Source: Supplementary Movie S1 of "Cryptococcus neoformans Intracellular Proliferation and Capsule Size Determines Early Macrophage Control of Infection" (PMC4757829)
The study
The authors inject the pathogenic yeast Cryptococcus neoformans into the bloodstream of zebrafish larvae 2 days after fertilisation, and use live fluorescence imaging to follow how macrophages and fungal cells interact and how this relates to the course of infection.

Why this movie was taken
It is one close-up from time-lapse imaging used to follow individual macrophages and yeast inside the living, anaesthetised animal. Macrophages carry mCherry (Tg(fms:Gal4.VP16)i186; Tg(UAS:nfsB.mCherry)i149; magenta); the yeast is wild-type-derived strain H99 expressing GFP (green). Where both colours overlap the signal looks whitish. Single panel. Larvae were imaged for 12 h from 2 h after infection, every 2 min, with a 20x objective and 10 z-sections 2.5 µm apart; this clip is an excerpt of 45 frames, played at 5 frames per second. Its start time within the recording is not given, nor whether frames are projections or single planes. No clock or scale bar is visible in the frames shown.

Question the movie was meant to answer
How do a macrophage and the yeast cells associated with it behave over time in a living host?

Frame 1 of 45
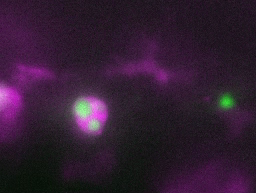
A macrophage in a living zebrafish larva is holding cryptococci it has already engulfed. The rounded cell, filled with mCherry, contains two bright GFP-positive bodies, one large and one small, and its mCherry dips where they sit, so uptake probably happened before this clip begins. The larger body is about a third broader than the free yeast nearby and may be two yeast overlapping. A paler patch on the opposite side is also GFP-positive, so it is more likely an out-of-focus third yeast than a vacuole.

Macrophages normally take yeast into phagosomes, which acidify and deliver killing enzymes. From other work, *Cryptococcus* tolerates this compartment: it can persist, bud, kill its host, or be expelled from a surviving macrophage (vomocytosis). The polysaccharide capsule, unlabelled here, also hinders uptake. The movie can therefore test whether the macrophage contains its cargo, and whether the yeast multiply or leave.

At this point the macrophage looks intact: its mCherry is bright and bounded, with no sign of leakage, and it has no long protrusions. The yeast retain GFP, consistent with intact cells but not proof of viability. A separate yeast some distance away has no clear macrophage around it and is probably extracellular. A bright neighbouring macrophage also overlaps GFP, so it may carry yeast too, while dimmer, branched mCherry-positive cells lie out of focus.

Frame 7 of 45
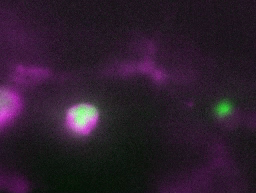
The macrophage keeps hold of its yeast while their arrangement shifts repeatedly. The yeast lie apart at first, then come to overlap near one side, leaving most of the mCherry-filled cytoplasm on the other. Since the arrangement changes from frame to frame (about 12 minutes in all, if none were dropped), the round, weakly attached cell is probably rolling, with cytoskeletal movement of phagosomes and focus changes possibly contributing. The clustering therefore need not mean that phagosomes have fused.

The cargo is larger than a single view shows. The pale patch brightens into a clear yeast as the cargo turns, and in two views four GFP bodies can be told apart. GFP summed over the cell stays within about 5% throughout, so the extra bodies were already there and came into view. They are not buds, which *Cryptococcus* typically takes hours to produce.

The macrophage contracts and bulges slightly but keeps its mCherry, with no sign of lysis or expulsion. The separate yeast only jitters and remains without a clear host, while a blurred mCherry-positive cell below shifts away, probably a migrating macrophage.

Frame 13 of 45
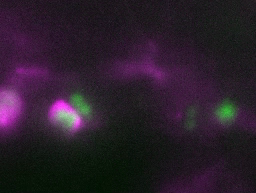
The macrophage now has yeast on its outside as well as inside, and these probably come from its own cargo. It is compact at first, with all its GFP inside the mCherry outline. Within about four minutes one yeast stands at its edge, then two lie clearly beyond it with a dimmer third beside them, while two bright ones stay inside and the cell flattens and extends an mCherry-filled arm beneath the outer group. It becomes irregular, then compacts again, leaving two yeast against its surface with no mCherry around them.

Arrival of passing yeast is the weaker reading. GFP summed over the cell and everything touching it rises briefly but ends no higher than before, although one free yeast here carries about a fifth of that total. The free yeast seen drifting are also several cell widths away. Two readings remain: the macrophage expelled part of its cargo while surviving (vomocytosis, in which the phagosome fuses with the plasma membrane [PMC6935858]), or some yeast were stuck above or below it all along and rotation brought them into profile. The frames do not separate these.

Lysis is unlikely, since the cell keeps its bright, bounded mCherry.

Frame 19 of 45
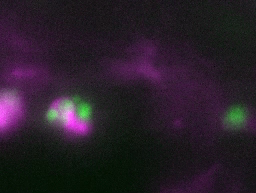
The macrophage repeatedly reaches around the outer yeast, as if to engulf or re-engulf them, without closing over them. Over about 12 minutes it reshapes on the side they touch: an mCherry-filled arm rises above them, withdraws until two yeast lie clearly outside, rises again, and is then replaced by a broad lobe beneath them. The outer yeast now sit in a notch resembling an open phagocytic cup. Actin assembly probably drives these arms, while the unlabelled capsule may stop the membrane from gripping and sealing. One outer yeast briefly overlaps mCherry, but this does not last, so it is not evidence of uptake.

The outer yeast stay close to each other and to the macrophage as they shift around it, suggesting adhesion or confinement. A dimmer third appears with them at the start and end of this interval. Reaching for the yeast does not tell us how they got outside: a macrophage could probe passing yeast or recapture ones it had just released.

Three GFP bodies are distinguishable inside by the end. One lies close to the far edge, but has not separated. The macrophage is still motile and keeps its mCherry, so carrying this cargo has not disabled it.

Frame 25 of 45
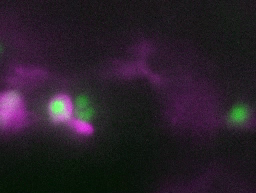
The macrophage keeps probing the outer yeast with one arm at a time, but still fails to enclose them. The cup beneath them persists briefly, then gives way to a slender, hooked arm over their other side. About two minutes later this is replaced by an mCherry-filled lobe below, so the two sides are not covered together. Such rapid switching probably reflects local actin assembly and retraction, with poor grip on the capsule a plausible but untested reason for failure.

The lobe briefly overlaps GFP and looks almost separate from the cell body, as if it had wrapped one yeast. It then reappears as a continuous arm, and three yeast can be distinguished outside mCherry. This suggests transient wrapping or optical overlap, not completed uptake or cell fragmentation.

Meanwhile one internal yeast becomes sharply visible within a nearly complete mCherry rim, supporting retention of the cargo. Its brightening probably reflects rotation or focus, perhaps with a second yeast lined up behind it; paler GFP beside it may be another.

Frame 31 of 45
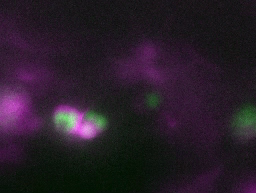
The macrophage comes closer to covering the outer yeast, then loses them again. It spreads over them and stretches into a long, curved arm, with hazy GFP along it and no yeast distinctly outside. About two minutes later the arm has shortened and one yeast protrudes from its end. Three then lie exposed above a thin mCherry-filled shelf. This reversal argues against sealed phagosomes, in which the yeast should stay enclosed; the macrophage probably pushed actin-driven membrane across them and then retracted it.

The same three yeast probably make up the outer group throughout, since GFP summed over the whole assembly shows no lasting step up. Two or more GFP bodies overlap within the main mCherry rim, so the frames do not show loss of internal cargo.

In the last four minutes the macrophage covers the group again: an mCherry-filled knob appears at its far side, then a new lobe with pale GFP overlap lies beneath it, wrapping at least part of one yeast while others remain exposed. A dim free yeast has appeared nearby, but it does not touch the macrophage. Another passes the edge of the neighbouring macrophage.

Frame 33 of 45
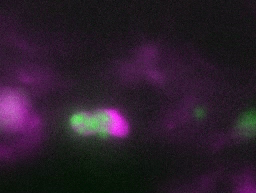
The macrophage briefly covers all the yeast with its own cytoplasm, then moves most of its cell body to the far side of them. It first becomes two-lobed: the thick main body holds the internal yeast, and a narrow neck joins it to a thin-walled, rounded pocket of faint mCherry containing the three outer yeast. About two minutes later the neck has gone, the bulk of the mCherry forms a bright, yeast-free lobe, and about six GFP bodies lie bunched behind it within a thinner sheet of mCherry.

These yeast had been exposed above a shelf about six minutes before the pocket appears, so the macrophage has spread over them, probably by actin assembly. The pocket may be a sealed compartment or a cup still open toward or away from the viewer; no membrane marker tells which. The later redistribution looks like cytoplasm flowing past or around the yeast, probably with myosin contraction, although rotation could contribute.

The former internal yeast have lost their thick rim but still overlap mCherry well above background, so they have not clearly left. The compact, bright lobe argues against lysis.

The dim free yeast drifts away uncaptured, confirming that loose fungi move through this area.

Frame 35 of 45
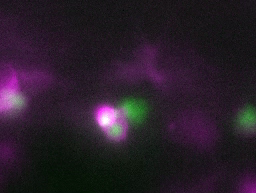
The macrophage now loses its cover over three of the yeast while keeping the others. Within about two minutes its cytoplasm gathers around two bright GFP-positive cells, and three yeast stand out from its surface, the nearest in strong mCherry, one under a faint veil and the farthest almost bare. About two minutes later no mCherry lies over this group, and it has become a broad GFP haze beside the cell. GFP summed over the assembly does not change across this step, so the haze is most simply the same three yeast moved out of focus, not a new clump.

This is the clearest separation of yeast from cytoplasm so far. It looks like release from a surviving macrophage, as in vomocytosis. However, these yeast were covered only minutes earlier by thin cytoplasm that may never have sealed, so membrane slipping off an incomplete cup fits equally well.

The macrophage contracts into a bright lobe and a second, rimmed compartment, still holding two yeast and a smaller, dimmer GFP body. The intense overlap in the bright lobe probably reflects a yeast stacked with thick cytoplasm, not killing or growth. GFP that has overlapped the neighbouring macrophage since the start sharpens into a distinct body at its edge, so that cell probably carries yeast.

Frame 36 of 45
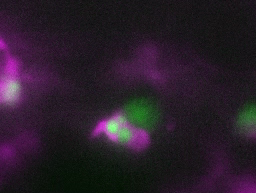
The macrophage re-spreads from its compact shape and still carries its yeast. Within about two minutes it pushes out a pointed arm on one side and a broad, yeast-free lobe on the other, probably through local actin assembly at one end and cytoplasm flowing into the other. The intense overlap seen before now resolves into a distinct GFP-positive yeast beside a second one, which supports stacking with thick cytoplasm rather than any change in the fungus. A smaller, dimmer GFP body lies next to them. It was already beside the bright yeast when the outer group formed its haze, so it is probably a third internal yeast; a bud cannot be inferred from one view.

The broad GFP haze stays beside the macrophage but becomes wider and dimmer without losing total GFP, as expected if those yeast move further out of focus. It has no mCherry above background. The new lobe reaches along its border without covering it, so these yeast remain outside.

In the neighbouring macrophage, the GFP body now overlaps mCherry more fully while the cell stretches, making it more likely that this cell carries yeast too.

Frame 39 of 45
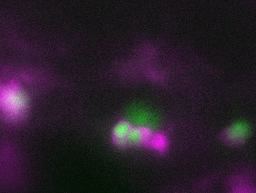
The macrophage is shuttling cytoplasm between its two ends while its yeast stay together. The pointed arm withdraws as the opposite lobe fills with bright mCherry, then regrows as that lobe dims, and finally retracts again as the lobe extends further. Each reversal takes about two minutes, so actin protrusion at one end and contraction at the other are probably competing, without a settled direction of travel; rotation may exaggerate the swing.

Two GFP-positive yeast remain in or against the mCherry throughout, each in a dip in the cytoplasm. The smaller, dimmer body also stays within the cell's outline, and switches from one side of the brighter yeast to the other, as expected if the cell or its cargo turns. This makes a third internal yeast more likely than one of the outer group. The hazy outer cluster stays beside the cell, uncovered, even as the lobe slides along it.

The neighbouring macrophage rounds up and keeps its GFP overlap, strengthening the case that it carries yeast. The distant yeast, which already had faint mCherry along one edge, now has a sharper, brighter patch there, suggesting contact with a further macrophage, but not yet uptake.

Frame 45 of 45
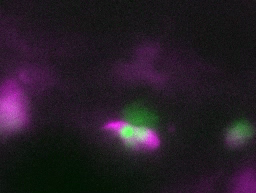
The macrophage ends the clip still carrying yeast and still shifting cytoplasm between its two ends. It extends a pointed arm for about four minutes, then mCherry gathers around the yeast as the opposite lobe dims. That lobe refills as the yeast end thins, and a new arm emerges in the last two minutes. This cycle is slower than the two-minute reversals noted earlier and brings little net travel, consistent with competing actin protrusion and contraction, although focus may contribute.

The two brighter yeast stay side by side. The dimmer third keeps its GFP and its place beneath the brighter one even when mCherry surges over that end, which fits a place inside or behind the cell. The outer cluster stays out of focus beside the macrophage, still uncovered, and no arm reaches around it.

The neighbouring macrophage's GFP overlap becomes more diffuse. The mCherry beside the distant yeast brightens, but its overlap with the yeast changes little, so this remains contact rather than shown uptake.

Over roughly 90 minutes, the macrophage does not lyse and no budding is resolved. It keeps some yeast without visibly clearing them, but others that it had covered now lie outside it. Fungal viability remains untested.

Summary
The macrophage carries *Cryptococcus* it probably engulfed before the clip begins and stays intact and motile throughout (0–88 min, assuming 2 min per frame and none dropped). It starts rounded, with at least four yeast. At about 16–20 min two, then three, appear beyond its mCherry. Summed GFP shows no lasting rise, so they were probably part of the same group and not newcomers: expelled, or stuck to the cell and rotated into view. From about 24 to 60 min the cell pushes arms and cup-like lobes against this outer group, probably by local actin assembly, but each withdraws.

At about 62–64 min the macrophage covers the three outer yeast, first in a thin-walled mCherry pocket on a narrow neck. By 66–68 min they stand out and then lie free of mCherry, drifting out of focus as a broad GFP haze. The cell shifts by roughly a body length and keeps two yeast, probably three. Until 88 min cytoplasm swings between a pointed arm and the opposite lobe, with little further travel. From other work, phagosomes should attack the yeast and the capsule should hinder uptake; neither process is labelled here.

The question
The movie answers the question largely by example. A macrophage can carry several yeast for nearly 90 minutes while it keeps reshaping, without lysing or visibly clearing them (frames 1, 36 and 45). Its hold on others is reversible: yeast go from covered to uncovered at frames 9–11 and 33–35 while the cell stays alive-looking and motile.

This resembles non-lytic expulsion (vomocytosis), which has been reported in zebrafish [PMC6935858]. It is not proven, because yeast at frame 9 could have lain above or below the cell, and the pocket at frame 32 may never have sealed. No budding is resolved, and retained GFP does not prove viability. One cell in a short excerpt cannot show how typical this is or how it affects infection.

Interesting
1. The outer yeast stay beside the macrophage without stable enclosure. Capsule may block sealing while still allowing adhesion. I am fairly confident of the contact, but not of the cause. Acapsular yeast, capsule staining and a macrophage membrane marker would test this.

2. Three yeast pass from a thin mCherry pocket to no mCherry within about six minutes (frames 32–35), with summed GFP nearly steady. I am fairly confident that the haze is these yeast moved out of focus. Whether a sealed phagosome opened or an incomplete cup slipped off is open. In cultured macrophages actin polymerisation opposes vomocytosis [PMC6935858], so an actin reporter with a phagosome membrane or pH reporter, in full z-stacks, would separate the two.

3. After release, cytoplasm swings between two ends, with reversals over about two to four minutes. Bulky cargo or the nearby cluster may disturb polarity. The swing is visible; the link to cargo is a guess, and rotation may contribute. Faster imaging of actin and myosin reporters in yeast-laden and empty macrophages would test it.

